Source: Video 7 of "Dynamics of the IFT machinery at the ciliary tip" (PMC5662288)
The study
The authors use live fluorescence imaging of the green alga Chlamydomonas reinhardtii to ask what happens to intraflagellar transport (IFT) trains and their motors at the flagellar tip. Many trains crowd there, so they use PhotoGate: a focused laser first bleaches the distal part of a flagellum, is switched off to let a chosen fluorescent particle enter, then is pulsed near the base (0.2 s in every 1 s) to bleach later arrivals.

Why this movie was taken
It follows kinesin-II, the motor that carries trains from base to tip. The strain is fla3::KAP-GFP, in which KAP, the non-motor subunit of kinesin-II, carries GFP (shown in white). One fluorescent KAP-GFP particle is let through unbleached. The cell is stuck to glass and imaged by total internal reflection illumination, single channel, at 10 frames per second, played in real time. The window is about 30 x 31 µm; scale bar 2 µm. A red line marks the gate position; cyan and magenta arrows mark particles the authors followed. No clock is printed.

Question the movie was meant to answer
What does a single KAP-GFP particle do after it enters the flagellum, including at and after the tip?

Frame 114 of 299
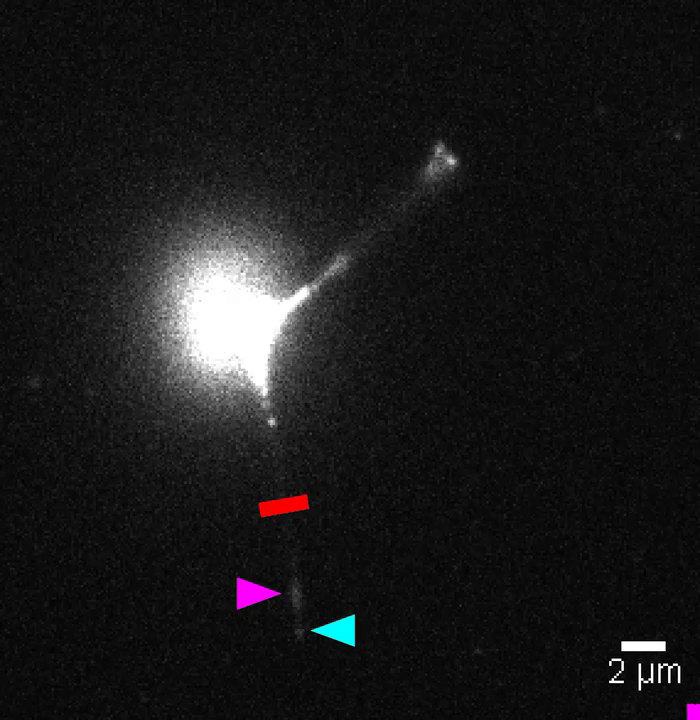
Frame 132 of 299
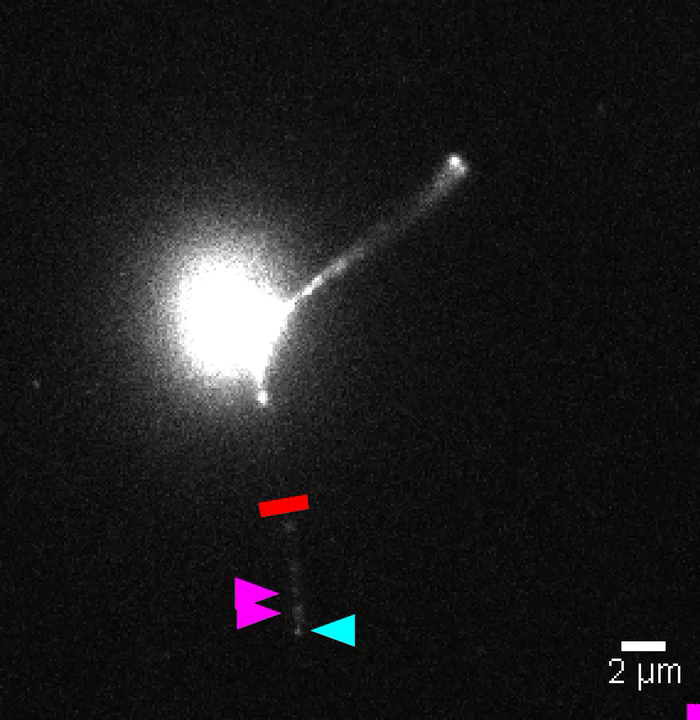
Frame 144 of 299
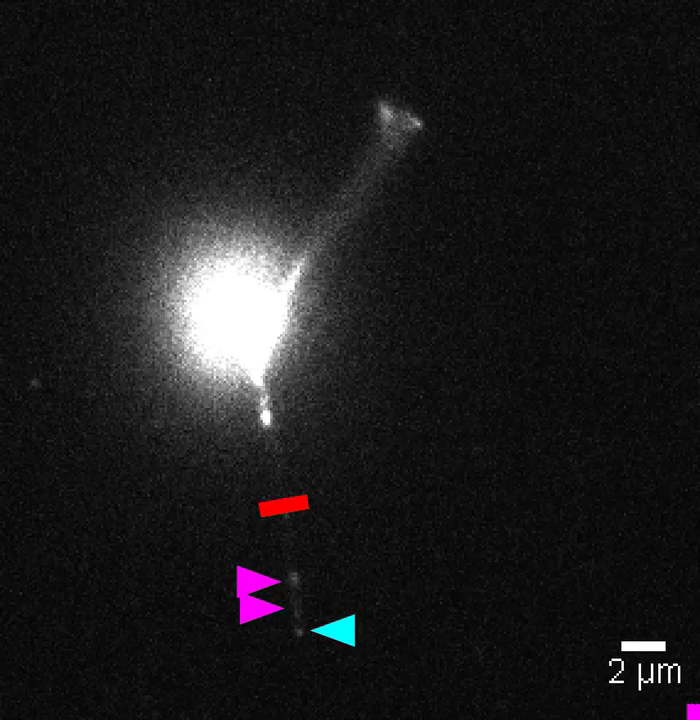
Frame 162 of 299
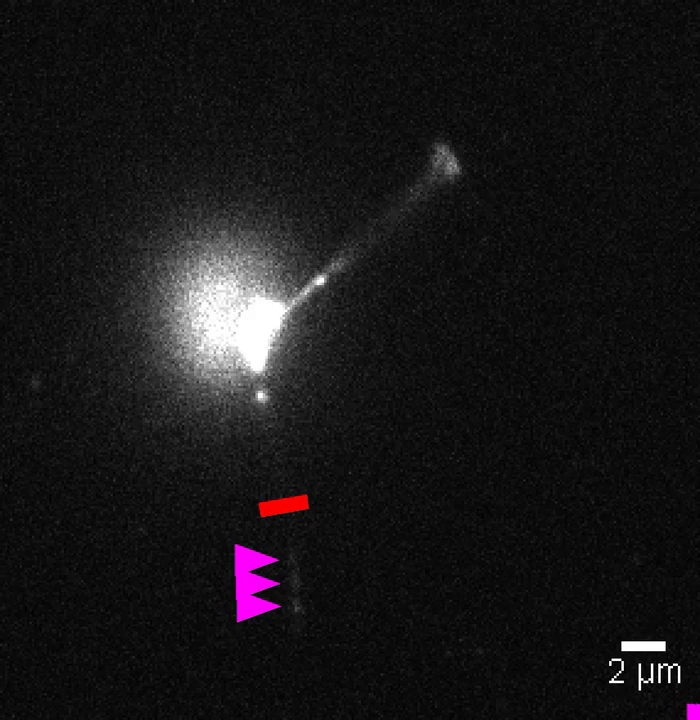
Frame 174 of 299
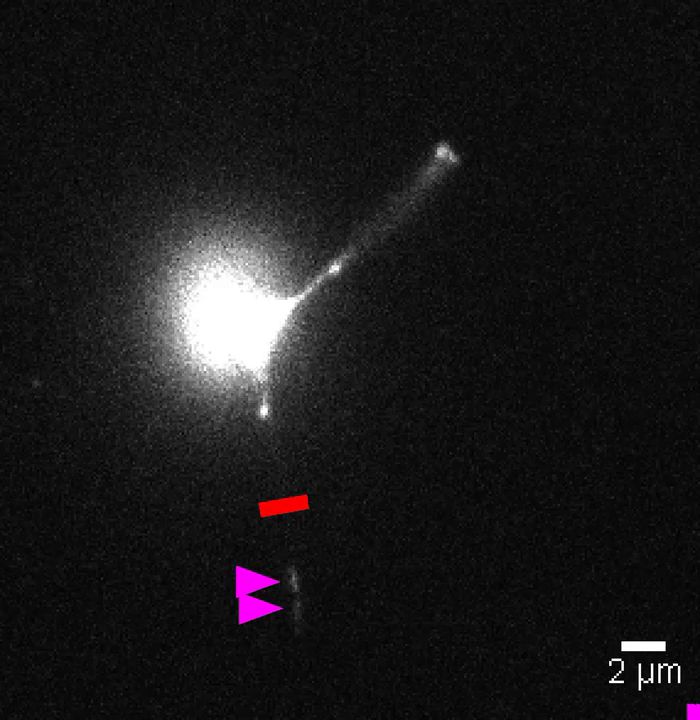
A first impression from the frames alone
After the tip, kinesin-II wanders in both directions instead of riding home on a steady dynein-driven run. Seen: outward travel is even and one-way at about 2.5 µm/s (frames 1-69). After release, the marked KAP-GFP groups move tipward and baseward, by unequal amounts at the same time, with shifts near 0.8-1 µm per 0.1 s and pauses. None is followed to the cell body. Inference: the motor detaches from trains at the tip and diffuses, so dynein-1b trains need not carry it. This also implies that kinesin-II recycling time should grow faster than flagellar length. Spots are near background and identities are uncertain.

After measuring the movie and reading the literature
Kinesin-II drifts back and forth after the tip
In both KAP-GFP movies examined (2 of 2, one flagellum each), the kinesin-II motor rides steadily to the tip of an algal flagellum and then moves both ways along it instead of riding steadily home, as the source paper already reports for this very movie.

Kinesin-II carries cargo trains from the base of the Chlamydomonas flagellum to its tip. The first reader noticed that past the tip the marked KAP-GFP spots stop moving like a motor on a track and wander both ways. That is in the pixels, in 2 of 2 KAP movies examined, one flagellum each.

What could not be tested comes first. This movie has no train label, so detachment is not seen, and neither is independence from dynein nor the dependence of return time on length. No dynein-mutant movie was available. And one test came out mixed.

Each image is shown three times, giving 100 unique images at 10 per second. Outbound motion is ballistic: 2.39 µm/s, no backward step in 18 points. The spot rests about 1.5 s. Then tip light falls as shaft light rises, and a remnant lingers. The released groups step baseward and tipward 8/3, 21/26 and 15/13 times.

Because the spots are dim (36% of marked positions lie within the noise limit) and a tracker on empty shaft also gives a diffusion-like curve, I used a test that needs no tracks: how the light pattern shifts with time. Dynein shifts steadily baseward, reaching -0.92 µm at 0.6 s. KAP in Video 6 does not shift. KAP in this movie does not shift up to 0.3 s, but at 0.4-0.6 s it is displaced -0.73 to -0.95 µm, as much as dynein. All three tracks also end baseward of where they began. A few diffusing groups released at a closed end would drift that way (inference), but short baseward rides are not excluded. From this movie alone I put diffusion at about 0.75.

The paper lifts that to about 0.90. It reports D = 1.68 µm2/s from 27 traces, all clusters from 195 trains diffusive, recovery after bleaching giving 1.8, and KAP and dynein leaving separately in 18 of 21 cells. My own slopes for the longer tracks, 0.14-0.26, are lower; linking bias and blur could explain this.

None of it is new. The movie's legend describes diffusion after the tip. Figure 3-figure supplement 2 is this movie's kymograph and matches mine. The length-control consequence, a 42 s return against 4 s, is the paper's main model. PMC7652414 treats diffusive return as established. Verdict: observation confirmed, interpretation supported chiefly by the authors' larger data, and already published.

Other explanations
1. KAP partly rides retrograde trains. FOR: Video 7's correlation shift at 0.4-0.6 s (-0.73 to -0.95 µm) is as large as dynein's in Video 5 (-0.61 to -0.92); upper group frames 59-79 drifts -0.98 µm/s, R2 0.83; first release -1.4 µm/s with 8/3 steps; the best straight line of all is baseward, 43.4 at -1.5 µm/s. AGAINST: no shift at 0.1-0.3 s where dynein already shows -0.34 at 0.2 s; the upper group steps 7/7; a tipward line at +1.5 µm/s is nearly as bright (42.5); Video 6 has no shift. Short rides are not excluded. About 0.05 as the main route.
2. Noise linking and identity swaps. FOR: 36% of marked positions are within the null; negative step correlations; exponent 0.70 on empty shaft. AGAINST: linking-free correlation at 0.1-0.3 s is 0.47, 0.28, 0.20 against a null 95% limit of 0.117, so real signal persists. Explains some large steps; about 0.03 as sole cause.
3. Fresh particles passing the gate. FOR: faint spots near the gate at unique frames 42-48 are unattributed. AGAINST: shaft signal rises exactly as tip signal falls and no outbound line crosses the gate. About 0.01.
4. Flagellum movement or defocus. AGAINST: the tip remnant stays at row 632 while shaft spots move. About 0.01.
'None is followed to the cell body' is uninformative: the gate would bleach returning particles (inference).

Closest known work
PMC5662288 (source, opened): same movie, same finding, MSD test, dynein comparison and length-control consequence. Nothing in the reader's claim is left as new.
PMC7652414 (opened): treats diffusive kinesin-II return as established, citing Chien 2017 and earlier work, estimates about 35 s return, and models length; differs in using slow-motor mutants and modelling.
Not opened: PMC6992383 and PMC5331336 (search hits only); Engel 2012, Pedersen 2006, Reck 2016, Hendel 2018 and Fai 2019 (known only as citations).

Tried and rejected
MSD exponent as proof of diffusion or confinement: rejected after the empty-shaft control. Replaced by a linking-free correlation with dynein as positive control, which supports Video 6 clearly and Video 7 only at short lags. Off-axis noise strip: contaminated by the cyan arrow before frame 53; pre-release shaft used instead. Video 5 line fits were searched within a corridor along the visible run, so their straightness is partly imposed; the correlation test is not. Failed runs: a check (memory, redone in 30) and the Video 5 part of 35 (redone in 37). Searches did not return the dynein-mutant papers.

